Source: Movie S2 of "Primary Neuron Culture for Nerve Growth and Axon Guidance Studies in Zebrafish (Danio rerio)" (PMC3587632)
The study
The authors dissociate neurons from zebrafish embryos, grow them on coverglass, and test how their axons and growth cones behave in culture and respond to added guidance factors, including mammalian brain-derived neurotrophic factor (BDNF).

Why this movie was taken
It is a live calcium recording from one cultured spinal neuron, showing the growth cone at the tip of its axon. The cell is loaded with Fluo-8H, a fluorescent dye that is brighter when cytoplasmic calcium is higher. Intensity is pseudocoloured: blue is lower calcium, white is higher. Single panel, 100x objective. BDNF (150 ng/ml) is added uniformly to the bath at 0:00; a "BDNF" label is present in the last frame. The printed clock (read as min:s) runs from -04:10 to about 10:40, so frames are about 5 s apart, although the methods state 15 s capture intervals. No scale bar is visible in the frames supplied. The embryo stage and substrate for this cell are not stated.

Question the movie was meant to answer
Does calcium in the growth cone change after BDNF is added to the bath, and if so, how, when and where?

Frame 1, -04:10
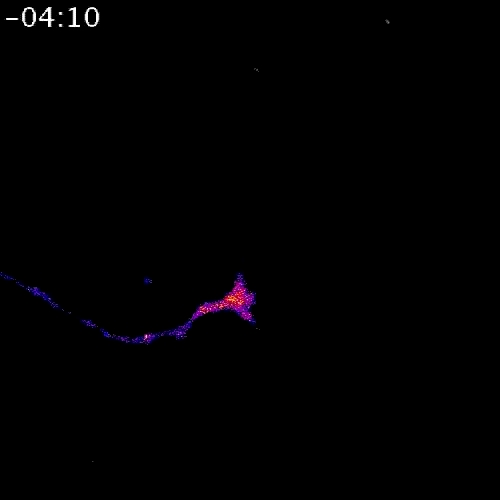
The spinal neuron is exploring its surroundings with a growth cone, the motile tip of its axon, and here it rests before any BDNF has been added. A growth cone has a thicker central domain, where microtubules deliver organelles, and a thin actin-rich edge that extends and retracts. Cytosolic calcium links guidance cues to that machinery: pumps and stores keep it low, and entry through membrane channels or release from the ER raises it. In other vertebrate neurons, BDNF binds TrkB, which through PLC-γ and IP3 can release stored calcium and open TRPC channels; modest rises generally favour extension or attraction. The experiment asks whether this zebrafish growth cone responds to mammalian BDNF, which, added uniformly, offers no direction to steer by.

At four minutes before addition, the growth cone is spread, with pointed projections on either side and a short leading margin. Fluo-8H signal is moderate, highest in the centre and the adjoining axon neck, weaker at the edges and along the thin axon, apart from one small bright varicosity. Because this single-wavelength dye also reads brighter where cytoplasm is thicker, that gradient probably reflects volume at least partly, so changes over time will be more informative than this resting pattern.

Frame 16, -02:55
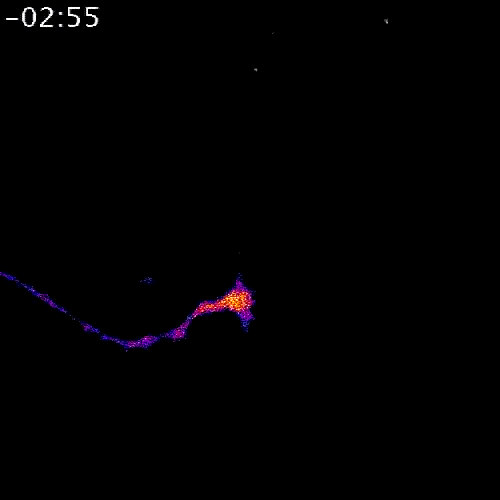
Before any BDNF arrives, the neuron's cytosolic calcium is probably drifting upward by itself. Fluo-8H signal in the growth cone wavers at first, dipping slightly near -03:45, then climbs most clearly from about -03:20 onward, until the central domain and axon neck are brighter than at the start. The axon shaft and its swellings brighten too, so the change is not confined to the tip. Spontaneous calcium entry or store release is known in other growth cones and could produce this, but the dye cannot identify the source.

The growth cone also reshapes without advancing: its centre becomes more compact while the lower projection thins and swings back, as actin-based protrusions turn over. Thicker cytoplasm could therefore add to the central signal; brightening along the shaft makes that an incomplete explanation, though a focus shift remains possible. The baseline is thus not flat, and a gradual rise after BDNF would have to exceed this drift to count as a response.

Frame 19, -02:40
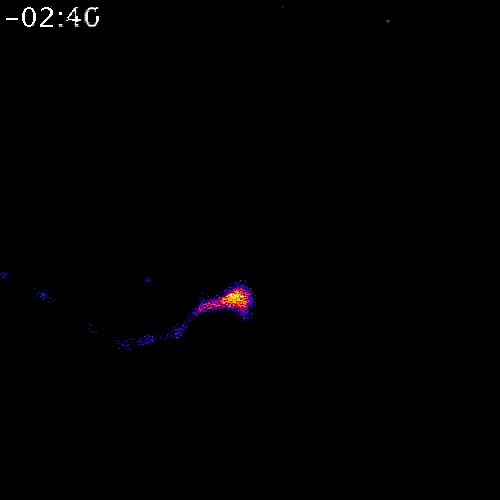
The neuron shows no convincing calcium event here; the apparent split between growth cone and axon is probably mostly a change of focus. Fluo-8H signal slips slightly in the growth cone and shaft until -02:45. Then, within one 5 s step, the central domain becomes brighter and more concentrated while the axon and its swellings fade almost to nothing and the pointed upper projection blurs into a rounded edge. A focal plane rising off the coverglass would favour the thick centre and lose the thin axon and filopodia, so their disappearance cannot be read as retraction.

A local calcium rise in the central domain, from the ER or membrane channels, remains possible, but it would not by itself explain the simultaneous loss of the shaft. The earlier shaft-wide brightening looks different: two distant specks that dim or vanish around this step had stayed about as bright while the growth cone and axon rose after -03:20, so that slow upward drift in calcium is not easily dismissed as focus.

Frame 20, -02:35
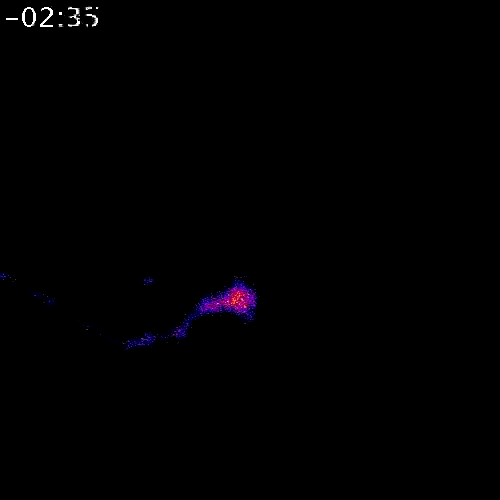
The growth cone's central brightening does not last: within 5 s the Fluo-8H signal there falls well below its level at -02:40, while the axon shaft and its swellings stay about as faint as before. A brief calcium rise could end this way, since pumps in the plasma membrane and ER can clear a small rise within seconds, and a loss limited mainly to the central domain would fit that.

The cell's outline argues for caution, however. The neck and centre look broader and softer as they dim, as expected if their light is being spread by further defocus, and the axon has not recovered as it should if focus had simply returned. A focal plane that continued to drift is therefore probably the main cause, with a short calcium transient still possible.

The growth cone has neither advanced nor collapsed. Pre-BDNF intensity can thus swing strongly in one step, so a single bright or dim frame after addition would not establish a response.

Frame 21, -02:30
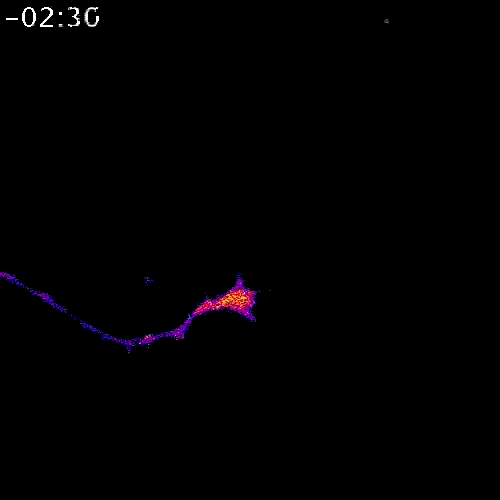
The axon and growth cone were intact throughout: within 5 s the whole shaft is continuous again along its earlier course, and the growth cone's two side projections are sharp and pointed. A neuron could not plausibly rebuild this much axon and both protrusions in the same places so quickly, so their fading was loss of focus rather than retraction.

Fluo-8H signal rises in the central domain, neck, varicosities and shaft together. A calcium rise spreading through the axon, for example by voltage-gated channel entry during spontaneous activity, could brighten all of these within one interval, but it would not narrow the blurred outlines. Refocusing explains both, which also weakens the case for a calcium transient at -02:40, though a smaller change in calcium could be hidden beneath it.

The growth cone remains spread and has not advanced. Its centre and neck are still much brighter than the shaft, consistent with thicker cytoplasm, higher calcium, or both.

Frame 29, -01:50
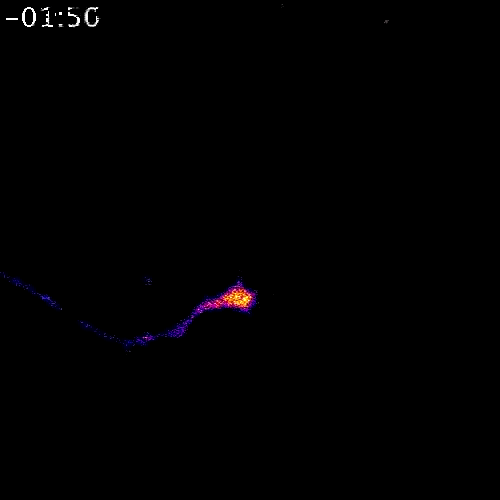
The growth cone is probably withdrawing its lower projection while still waiting for BDNF. The projection shortens stepwise from about -02:25 and is nearly gone by -01:55, while the opposite projection stays distinct until about -02:05. That staggered loss over tens of seconds fits actin-based protrusion turnover, with retrograde flow outpacing assembly, better than the abrupt, cell-wide blurring seen earlier. Meanwhile the leading edge puts out a faint, thin process, probably a filopodium, seen best at -02:05 to -02:00. The growth cone ends more compact, with no clear advance.

Fluo-8H signal in the central domain does not climb steadily: it rises at -02:25, falls back through -02:05, then brightens again in the last 10–15 s. The shaft and its swellings meanwhile fade, so no calcium rise is spreading along the axon. The late central brightening could be a local calcium rise, but cytoplasm gathered into a rounder, thicker centre, or renewed slow defocus, would look similar; the softening upper projection and the fading shaft, as at -02:40, favour a focus contribution. The resting growth cone is therefore changing shape, and its brightness is fluctuating, without the cue.

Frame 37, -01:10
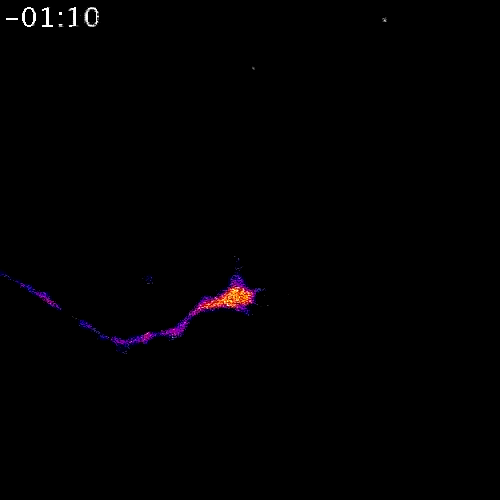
The growth cone is probing again before BDNF arrives, probably by polymerising actin into filopodia and widening the base of its upper projection. That base broadens gradually from about -01:35 and stays broad at -01:15, when the whole cell dims, so its growth is unlikely to be only a brightness effect. Above it a faint tip, detached from the base, marks a longer, very thin protrusion. The fine process at the leading edge shows again along much the same line as at -02:05, so it is probably one filopodium that persists near the detection limit, and a small point reappears on the lower side. The central domain has not clearly advanced.

Fluo-8H signal in the centre wavers, drops to a low at -01:15, then recovers in one step together with the neck, shaft and varicosities. A brief axon-wide calcium rise could do this, but distant specks on the field also fade in that single frame and return with the cell, so focus is the better explanation. No sustained calcium change accompanies the protrusions, which suggests that this resting motility does not need a large calcium rise.

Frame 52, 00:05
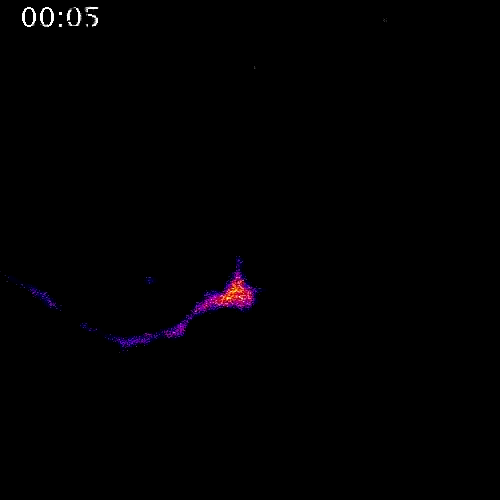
The growth cone reaches the clock's zero, the stated moment of BDNF addition, while still consolidating its upper projection, and it shows no calcium rise in the next 5 s. No BDNF label is on the field yet, so exposure at this point is not certain. Between about -00:45 and -00:30 the faint, broken process joins into a continuous spike, and Fluo-8H signal from the central domain extends up into its base. Because the tip reaches little farther than before, cytoplasm is probably filling an existing actin protrusion rather than lengthening it. The leading filopodium persists, and the small lower point is absorbed into a rounder edge.

Central signal dips at -00:45, recovers by -00:30, then declines to its lowest level of this interval at 00:05, with the neck and shaft also dim. Lower calcium could contribute, but the neck looks broader and softer, and distant specks on the field are fading at the same time, which points to slow defocus; bleaching is possible too. The dimming is therefore not evidence of a BDNF effect. Mixing, TrkB activation and downstream signalling would probably need longer than 5 s, so a later response remains open.

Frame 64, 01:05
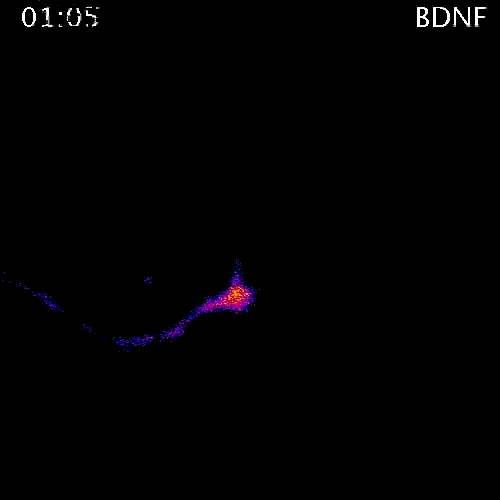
The growth cone shows no sustained calcium rise during this minute; instead, Fluo-8H signal falls gradually, most likely because the cell is slipping out of focus. After a small cell-wide brightening at 00:15, no larger than the earlier baseline swings, the centre, neck and shaft dim together until 01:05. The thin neck loses far more than the thick centre, about a third against less than a tenth since 00:05, and distant specks on the field fade to near nothing, as they did in the earlier defocused frames. Bleaching, dye leakage or calcium clearance by pumps could contribute, but would not favour the centre in this way.

The upper projection keeps its position and almost its full length, but Fluo-8H signal retreats from its base and the brightest region contracts into the central domain. Cytoplasm may be draining back from the projection, although overall dimming would also make its thinner parts look narrower. The growth cone neither advances nor collapses.

The BDNF label first appears at 00:50. If it marks actual addition, the neuron has had only 15 s of exposure, too little to rule out a delayed TrkB-dependent response.

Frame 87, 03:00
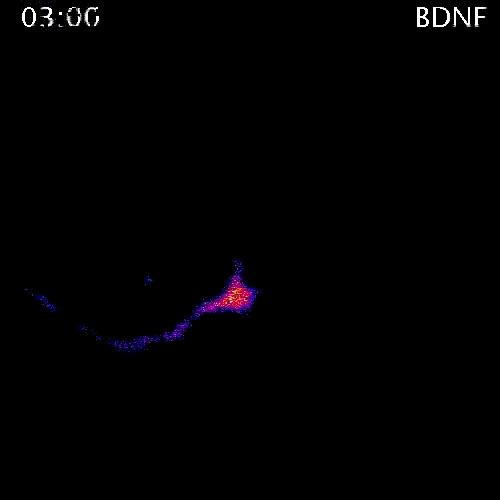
About two minutes into the labelled BDNF period, the growth cone still shows no sustained calcium rise. Fluo-8H signal in the central domain and neck only flickers around its 01:05 level, a little lower near 02:05 and back again by 03:00. The distant specks that reported good focus before BDNF stay almost invisible, so the cell is probably still partly out of focus, and a small rise could be hidden.

In mouse motor neurons, calcium spiking in growth cones increases within about 2 min of BDNF [PMC5670157], so the absence of a clear rise here is informative but not decisive: a slower response remains possible, as does weak activation of zebrafish TrkB by the mammalian ligand.

The growth cone keeps remodelling without advancing. Its upper projection thins until little more than its tip shows near 01:45–02:05, then its stalk refills by about 02:35, while the rest of the growth cone hardly changes; cytoplasm or actin may have moved back into it. A thin leading process returns from about 02:30 and remains, shorter, at 03:00. This probably reflects local actin assembly, but similar protrusions formed before BDNF, so it is not evidence of a response.

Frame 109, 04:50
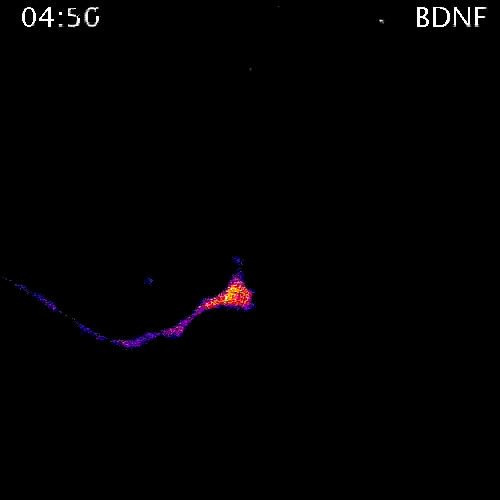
The growth cone and axon come back into focus here, so their brightening by 04:50 is not good evidence of a calcium rise. Fluo-8H signal in the central domain stays nearly flat through 04:30, while the neck creeps upward. At 04:40 the whole cell blurs and dims and the axon almost disappears, as at -02:35; by 04:45 the centre and neck are bright again, and by 04:50 the shaft and varicosities have followed. Over the same steps the neck and shaft become narrower and sharper, and distant specks that had been almost invisible since about 00:50 reappear.

The decisive comparison is with the last well-focused growth cone before the BDNF label: at 04:50 its centre and neck are about as bright as they were at -00:30. TrkB signalling or spontaneous activity could have added a little, but nothing here requires it, and the dim minutes before this were largely defocus rather than low calcium.

The upper projection's stalk shows a gap below its tip, and the leading point is not visible. Both are thin enough to be lost while focus is still settling, so neither shows that cytoplasm drained or that the edge withdrew; the central domain keeps its place on the substrate.

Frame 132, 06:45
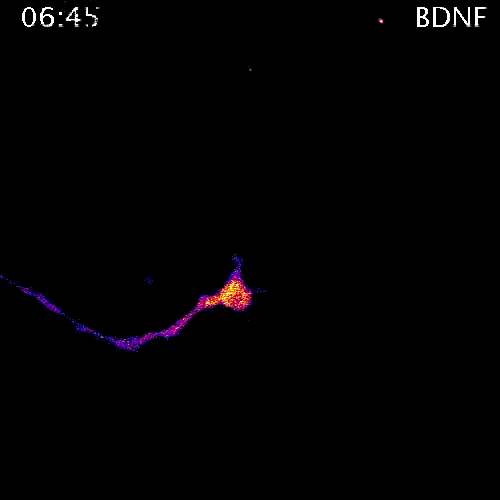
The growth cone and axon, now steadily in focus, hold their calcium close to the resting level for most of this interval and then step up slightly at its end. Fluo-8H signal in the central domain peaks near 05:00 and sags a little through 06:40, at levels the growth cone already showed in its brighter minutes before BDNF. At 06:45 the centre and neck brighten by roughly 15–20% in one 5 s step, and the shaft rises too. Distant specks that faded with earlier defocus stay steady, so this step is more likely a small calcium rise. TrkB-driven store release or channel entry could cause it, as could spontaneous activity; it is no larger than the swings before BDNF, and without an untreated control BDNF cannot be credited.

The upper projection's stalk is continuous from 04:55 onward. At the leading edge, faint traces from 05:30 become a clear thin process by 06:45, probably an actin-supported filopodium. The central domain has not advanced, so the growth cone is probing without measurable outgrowth.

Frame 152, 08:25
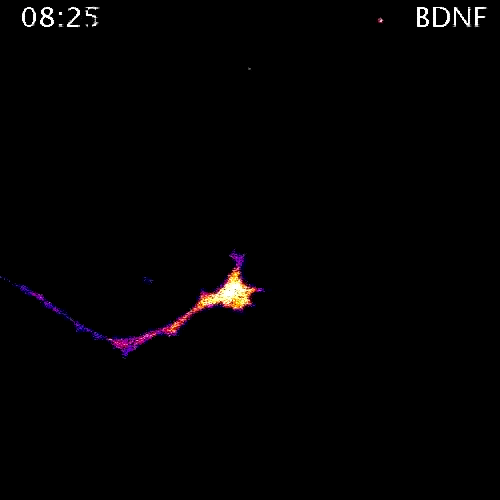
The growth cone now shows the strongest candidate yet for a true calcium rise, about seven and a half minutes into the labelled BDNF period. A smaller step comes first: Fluo-8H signal in the centre and neck rises at 07:35 and partly relaxes by 07:55. After a slow climb, it then jumps in a single 5 s step at 08:25. The central domain reaches the top of the display scale, and the neck and nearer swelling each brighten by roughly 40%. The far axon and distant specks change little and the outlines were already sharp, so refocusing or an exposure change explains this poorly.

That speed suggests channel opening or regenerative ER release. The similar relative rise in neck and nearer swelling shows that the event takes in the distal axon as well as the tip, although saturation hides how much the centre rises. Delayed TrkB signalling could be the trigger, as could a spontaneous transient; persistence would help show whether it is sustained.

The farther large swelling brightens gradually from 07:35, before the jump, and puts out a side point by 08:05, where a similar point stood before BDNF. The upper tip and leading process look fuller at 08:25, but brighter dye may simply reveal thin actin-rich edges. The central domain has not advanced.

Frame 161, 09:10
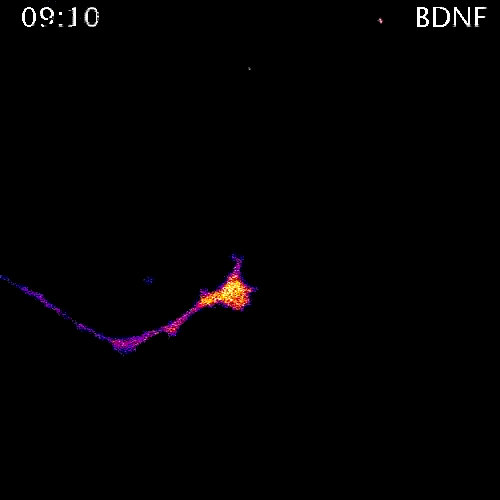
The growth cone is clearing the calcium rise it reached at 08:25, so this now looks more like a transient than a sustained response. Fluo-8H signal in the central domain stays near its peak through 08:40, drops most clearly by 08:50 and is lower still by 09:10; the neck and nearer shaft fall with it. The far axon does not fade in parallel and the outlines stay fairly sharp, so bleaching or defocus alone fits poorly. A fast rise followed by slower decay is typical of channel opening or ER release, with plasma-membrane and ER pumps then removing the calcium. BDNF remains only a possible trigger, because spontaneous transients have the same form.

The upper projection's tip and stalk look thinner, and the leading process is shorter by 09:10. Actin-based withdrawal may contribute, but falling dye signal would also hide thin edges. The central domain has neither advanced nor collapsed, so the transient has brought no visible outgrowth yet.

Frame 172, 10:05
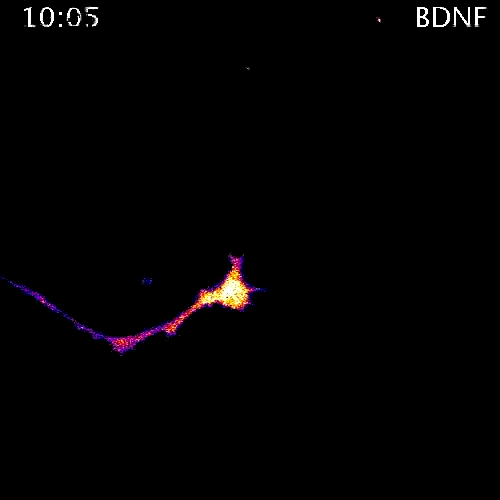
The growth cone is probably raising its calcium a second time, about nine minutes into the labelled BDNF period. Fluo-8H signal bottoms out at 09:15, having returned to about its level before the 08:25 jump, recovers unevenly through 09:40, then climbs until the central domain and much of the neck reach the top of the display scale by 10:05. The farther large swelling roughly doubles over the same time, having also risen and fallen with the first elevation, so the two events are shared along the distal axon. The far axon changes much less and distant specks do not brighten, which favours calcium over focus or exposure.

This climb, spread over about 25 s after 09:40, is slower than the 08:25 jump, suggesting entry or ER release gradually outpacing the pumps. Repeated rises fit ongoing TrkB signalling, but also spontaneous activity: slow spontaneous calcium waves in rat hippocampal growth cones last about a minute on average and are commonest in growth cones that are not advancing [PMC4061854]. Two rises are too few to establish an oscillation.

The upper projection's stalk fills and widens and its forked tip sharpens. The leading filopodium, traceable from 09:45, reaches beyond its 09:10 length, so actin-driven extension is plausible, though brighter dye also reveals thin tips. The central domain has not advanced.

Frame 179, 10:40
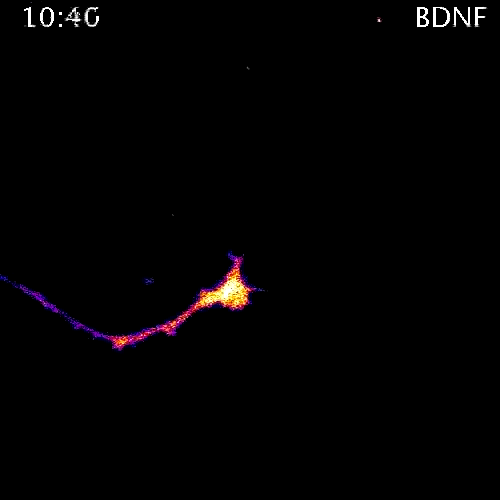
The growth cone's second calcium rise peaks and then begins to clear, as expected when pumps overtake entry or store release. Fluo-8H signal saturates the central domain and much of the neck through about 10:20, then falls back most clearly by 10:35. At 10:40 the centre is still bright, so clearance is incomplete.

The axon follows the same course. The shaft between its swellings is brightest at about 10:10–10:25 and then eases, and the farther large swelling peaks at 10:15–10:25 and dims by about a tenth, much as the centre does. In the last 10 s that swelling also becomes more compact, so its core looks brighter while its total signal falls; cytoplasm or organelles are probably gathering there, although local calcium release is not excluded.

The upper projection's fork becomes lopsided, one arm lengthening as the other shortens, which suggests local actin turnover. The leading filopodium persists, but the central domain has not advanced.

The growth cone thus shows two late elevations after the BDNF label appears, shared by centre, neck and distal axon, but one cell without a vehicle control cannot show that BDNF caused them.

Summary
The growth cone uses cytosolic calcium to couple external cues to actin and adhesion: channels and ER release raise it, pumps lower it. In other neurons, BDNF acts through TrkB, PLC-γ and IP3, with TRPC entry [PMC3907062, PMC3397209]. Before BDNF, this neuron's Fluo-8H signal rose after -03:20 while focus held, so its resting calcium probably drifts; large steps from -02:45 to -02:30 were mostly focus. The growth cone lost its lower projection by about -01:55 and consolidated its upper one. From about -00:30 to 04:40 the cell was slipping out of focus, which explains most of a long dim period; refocusing at 04:45–04:50 returned it to its earlier brightness. In steady focus, the centre and neck stepped up modestly at 06:45 and 07:35, jumped within 5 s at 08:25, fell by 09:15, rose again to saturation by 10:05–10:20, and were partly cleared at 10:40. Channel entry or ER release, opposed by pumps, probably produced these swings. Projections kept remodelling, but the central domain neither advanced nor withdrew once slow sample drift is allowed for.

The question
Partly. Calcium probably rises after BDNF, but late. The BDNF label appears at 00:50, although the clock's zero is the stated addition. Through 04:40 defocus could hide a small rise, and the brightening at 04:50 only restores the level seen before BDNF. Small rises at 06:45 and 07:35 precede two strong elevations, at 08:25 and around 10:05–10:20, about 7.5 and 9.5 min after the label. They involve the centre, neck and distal axon, change the far axon less, and exceed every frame before BDNF. Distant specks that vanish with defocus stay steady from 05:00 on, arguing against focus or exposure. The movie cannot show that BDNF caused the rises: there is one cell, no vehicle control, an unsteady baseline and a single-wavelength dye. In mouse motor growth cones BDNF increases calcium spiking within about 2 min [PMC5670157], faster than here.

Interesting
The growth cone elevates calcium twice within about two minutes. This could reflect ER release cycling against pumps, or bursts of channel entry. Slow spontaneous waves of similar length, commonest in growth cones that are not advancing, occur in rat hippocampal neurons without added BDNF [PMC4061854], a serious alternative for this stationary cone. I am fairly confident of the rises, but not of an oscillation or of BDNF as the cause. Longer ratiometric recordings with vehicle, TrkB inhibition, store depletion or calcium-free medium would separate these.

The farther large swelling begins to brighten at 07:35, before the main jump, and then shares both elevations, while the axon beyond it stays dim. It ends more compact. It may be a local release site, or gathered cytoplasm or organelles. Confidence in the brightening is good, in its cause low. A calcium-insensitive volume dye plus ER and mitochondrial labels would test this.

The upper projection outlasts the lower one, reaches farther by 10:40 than at -04:10, widens and forks, although the cone does not advance. Local adhesion may stabilise it, a bias that began before BDNF. I am moderately sure of the persistence; adhesion is a guess. Actin and paxillin imaging across many cells, with and without BDNF, would test it.

